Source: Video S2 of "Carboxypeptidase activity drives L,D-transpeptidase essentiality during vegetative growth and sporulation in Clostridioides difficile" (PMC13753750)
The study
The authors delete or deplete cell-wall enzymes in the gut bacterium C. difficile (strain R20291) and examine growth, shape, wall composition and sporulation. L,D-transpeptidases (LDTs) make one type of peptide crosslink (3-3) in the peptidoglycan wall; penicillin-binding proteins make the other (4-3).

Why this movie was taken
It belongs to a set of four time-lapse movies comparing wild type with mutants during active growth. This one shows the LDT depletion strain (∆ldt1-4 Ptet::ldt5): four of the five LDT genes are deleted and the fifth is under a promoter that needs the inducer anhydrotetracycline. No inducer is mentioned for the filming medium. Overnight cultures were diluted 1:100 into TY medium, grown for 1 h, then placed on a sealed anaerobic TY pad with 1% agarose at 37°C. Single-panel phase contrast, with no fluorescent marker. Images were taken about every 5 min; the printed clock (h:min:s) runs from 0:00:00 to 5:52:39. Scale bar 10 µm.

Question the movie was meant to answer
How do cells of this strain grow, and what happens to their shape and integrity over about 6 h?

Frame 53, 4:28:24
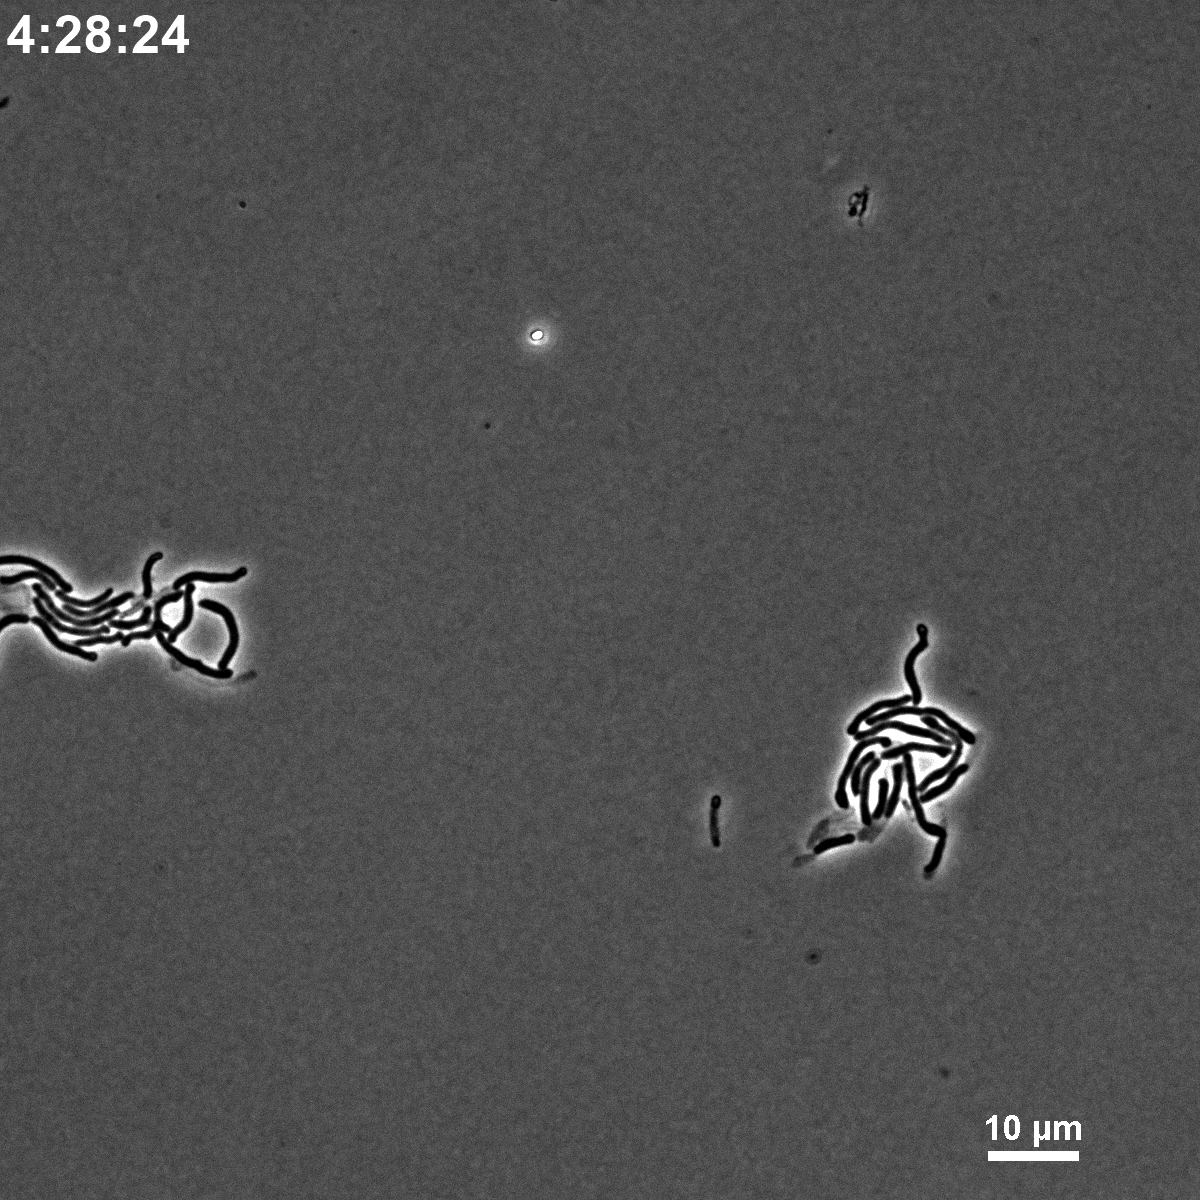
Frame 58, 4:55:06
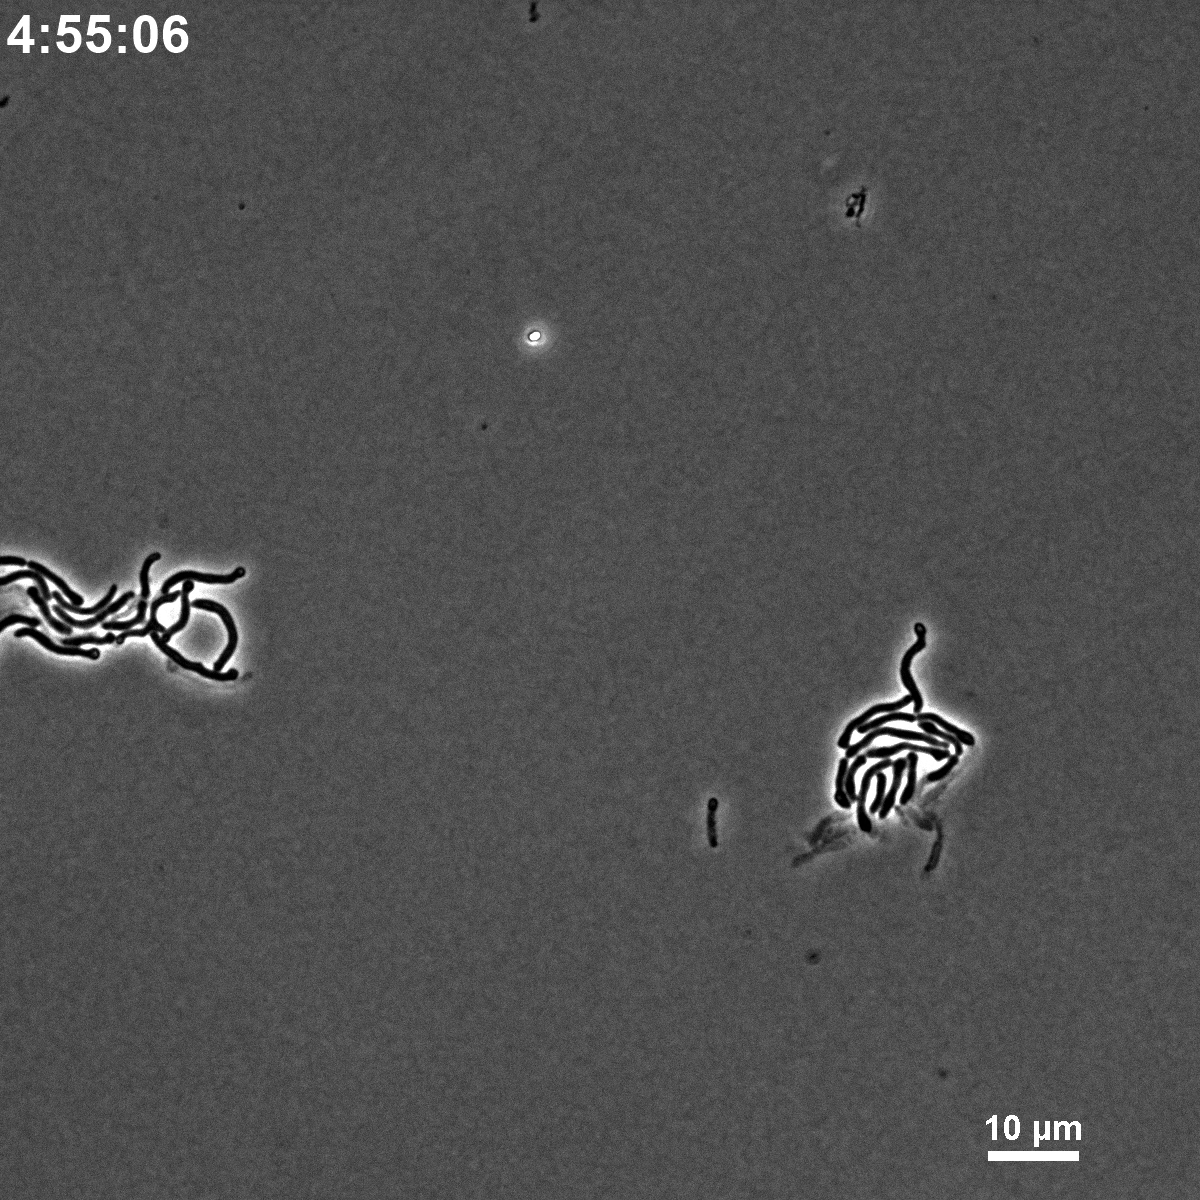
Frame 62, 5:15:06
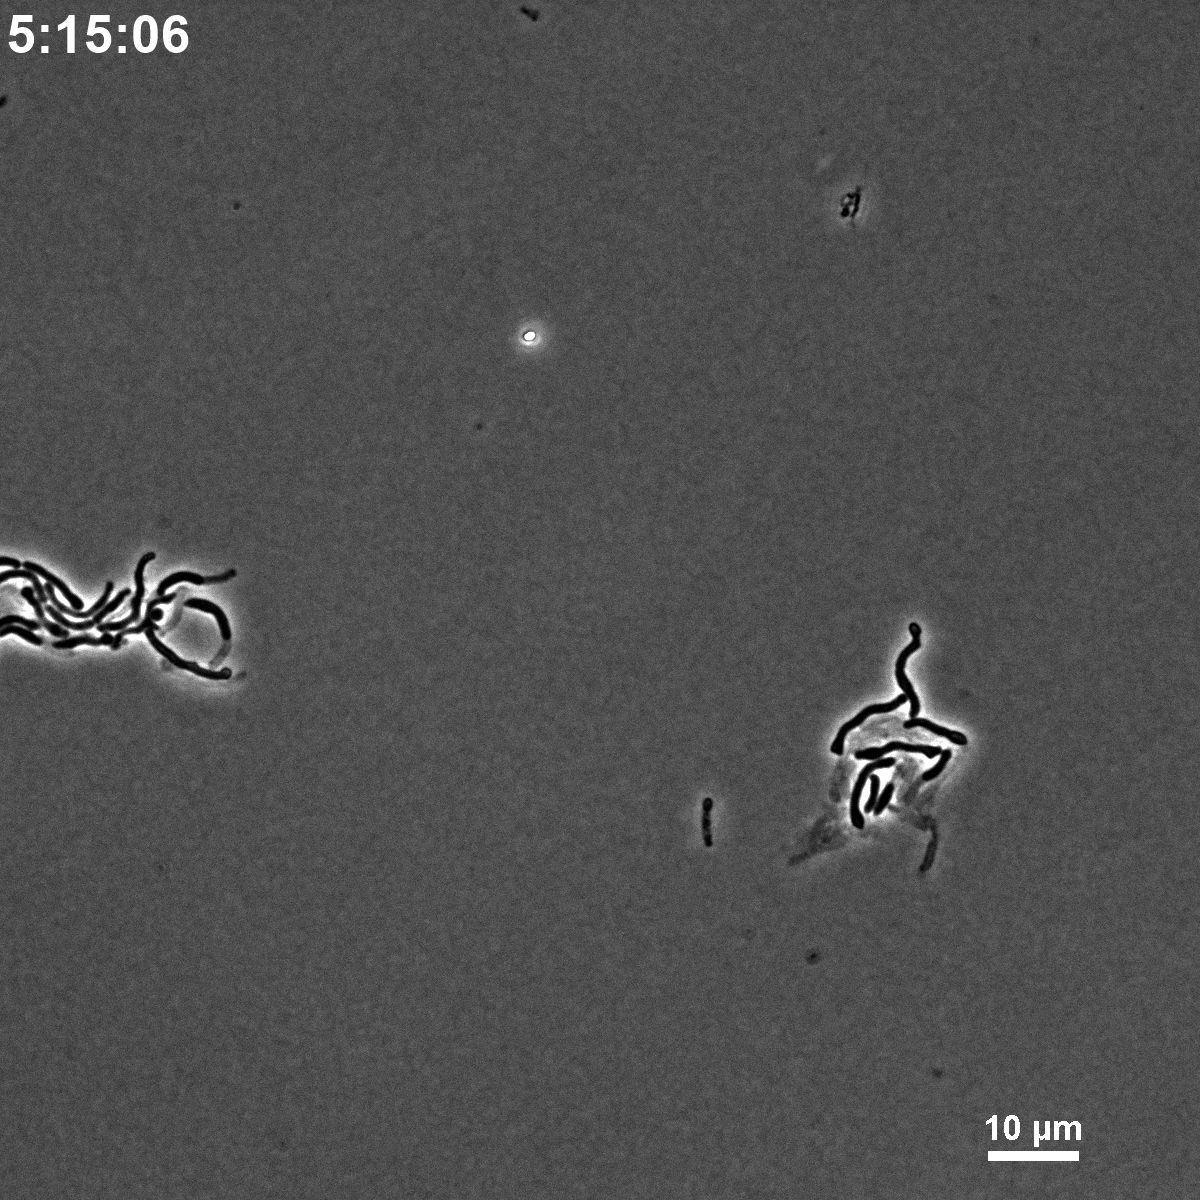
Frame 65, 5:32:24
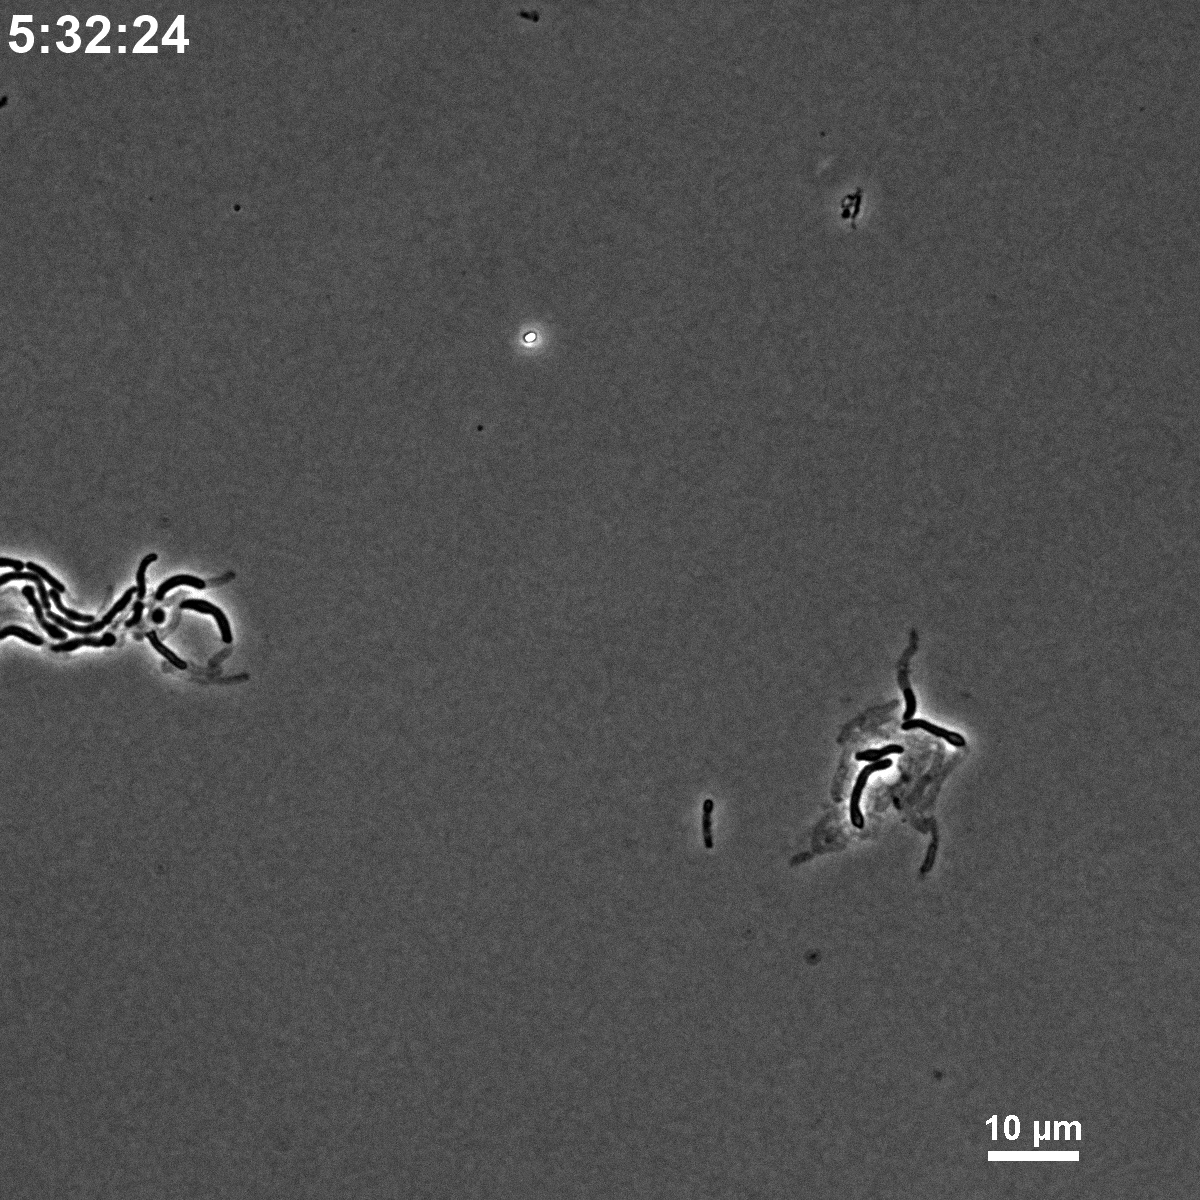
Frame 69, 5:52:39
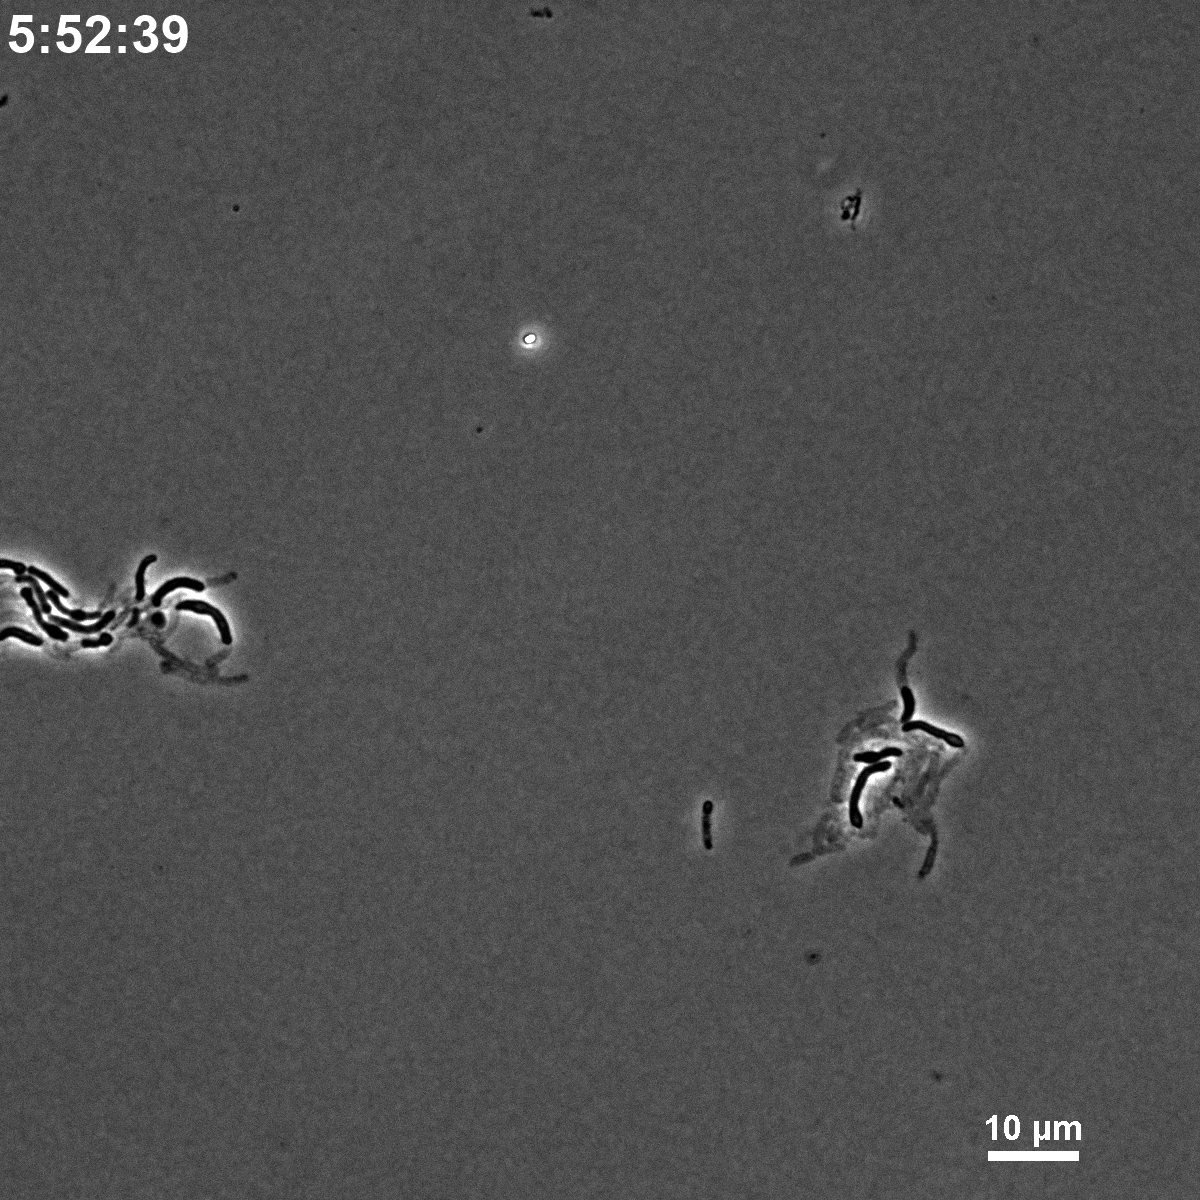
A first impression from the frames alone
Lysis stops at sharp internal boundaries, exposing hidden compartments in cells that look like single rods. Between 5:20 and 5:32 the outer ~7 µm of the outward-pointing cell pales while its 3-4 µm base stays dark to 5:52, with an abrupt boundary and no earlier cleft noted there. The same stepwise loss occurs in the daughter emptied at 0:46-0:51, the lower arm, the far arc and the ring's lower cell. Inference: septa and both membranes were already complete, so septation continues in LDT-depleted cells while daughter separation lags. The lysis itself maps otherwise invisible septa. It also means wall breach is lethal per compartment, not per rod, so counting visible rods would miscount cells.

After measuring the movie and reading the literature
Bursting bacteria empty only part of a rod
In a C. difficile strain losing its wall-linking enzymes, six rods that looked single emptied only up to a sharp line while the rest stayed dark, as expected if a closed dividing wall, which this species is known to make well before daughters visibly separate, was already there.

Two limits come first. No membrane or wall dye was used, so no septum can be seen. And the timing test that could show a barrier before rupture gave a mixed answer: one frame before loss, paling stopped within 0.35 µm of the later edge in 3 of 6 rods, with a good fit in only one, and in the upward cell it stopped 2.6 µm away.

What is seen is narrower and firm. In this film of C. difficile depleted of L,D-transpeptidases, 6 of 6 traced rods lost only part of their length in one frame interval. These were selected for that behaviour; whole rods also lyse, and I could not obtain a reliable frequency. The dark-to-pale edge was 0.2-0.3 µm wide in the three rods where it could be measured. The spared part stayed dark for at least 20 min in 5 of 6, and both that could be segmented enlarged by about 20% in area, so they were sealed.

A closed septum is the best explanation, at about 80%. It fits the sharp edge and the sealed, enlarging remainder. It also fits known biology: in C. difficile, two-cell chains with a stained septum and no invagination are common in Clades 1-4 (PMC12140426).

"Hidden" is less secure. Three rods showed no narrowing at the future edge, using a width measure that does detect a forming cleft at frames 5-9; but one rod was clearly narrowed, one weakly, and one was not measured. Two of the unnarrowed rods were already faintly brighter there, and dark cores are clipped to black in this display. Two of the reader's examples, the daughter emptied at 0:46-0:51 and the far arc, had visible junctions.

Retraction of cytoplasm in an undivided cell is less likely, but spared cores did darken and one widened at the moment of loss. Lost halo can explain the darkening, and width was steady in three others.

That separation lags because of depletion is not supported. No delay was measured, and delayed separation is normal for this species; wild type here also makes long rods with faint clefts. None of three other movies showed comparable lysis in sampled frames.

The paper reports bulging and lysis only. Its Fig 3 was unavailable; no supplementary figure shows this experiment. Hidden septa and the counting warning are already published. What is left is modest: in six selected rods, wall failure emptied part of a rod and spared the rest.

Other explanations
1. Already separated cells end to end with an unresolved junction: about 12%. True of the early daughter and far arc, and possible for H and C (narrowing). Against for A, B, D: no width minimum; for: faint brightening at the boundary in A and B. It differs from the best explanation only in how far splitting had gone.
2. Cytoplasm retracts into part of one undivided cell: about 5%. For: spared cores darken at loss (C 8.8→3.4, A 3.0→1.1, B 3.7→1.1) and C's inscribed width rises 0.91→1.1 µm; A's early paling is not at the final edge. Against: width unchanged (0.91-0.98 µm) in A, B, D; B and C enlarge afterwards; lost halo also darkens cores.
3. Membrane reseals at the break: about 2%. Against: B's early step. Not excluded for A, C, H.
4. Focus, drift or display artefact: about 1%. Changes are local with constant background; clipping affects 'invisible', not the loss itself.

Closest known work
PMC12140426 (opened by passages), nearest: C. difficile time-lapse with FM4-64. It states that two-cell chains were frequent in Clades 1-4 and usually segmented as one cell because no invagination was detected, and relates this loose division-separation coupling to absent FtsEX. Same: hidden septa in apparent single rods, counting caveat, delayed separation; it includes R20291, though septum spacing was not measured for that strain. Differs: no lysis, no LDT depletion. Left as new: only that lysis in the LDT-depleted strain is confined to part of a rod in six selected cases.
PMC8262956 (opened by passages): CwlA splits daughters; unseparated pairs 50% in mutant, 15% in WT. Same: septation and separation are distinct. Differs: enzyme, no compartment lysis.
PMC13753750 (source, opened): bulging and lysis only.
PMC10333910, PMC8372035 (abstract openings only): single-cell beta-lactam lysis.
The earlier PNAS LDT paper cited by the source was not found in the searches.

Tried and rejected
Full-path tracing jumped to neighbours (A 58-60, C 55 and 62, E 49, H 60); not used. In a check the refitted path for A at 61-63 slid onto halo near its base, so those three frames are void. Area masks merged for A and H, and D was merged at 63-64, so growth is quoted only for B and C. The debris drift tracker failed. An automatic partial-versus-whole lysis count was tried but misses known losses (e.g. B and most of A), so no frequency is given. My first draft said early paling supported a pre-existing barrier in two rods; the full test weakened this to 3 of 6 with one good fit. Depletion-specific separation lag: rejected as unmeasured.

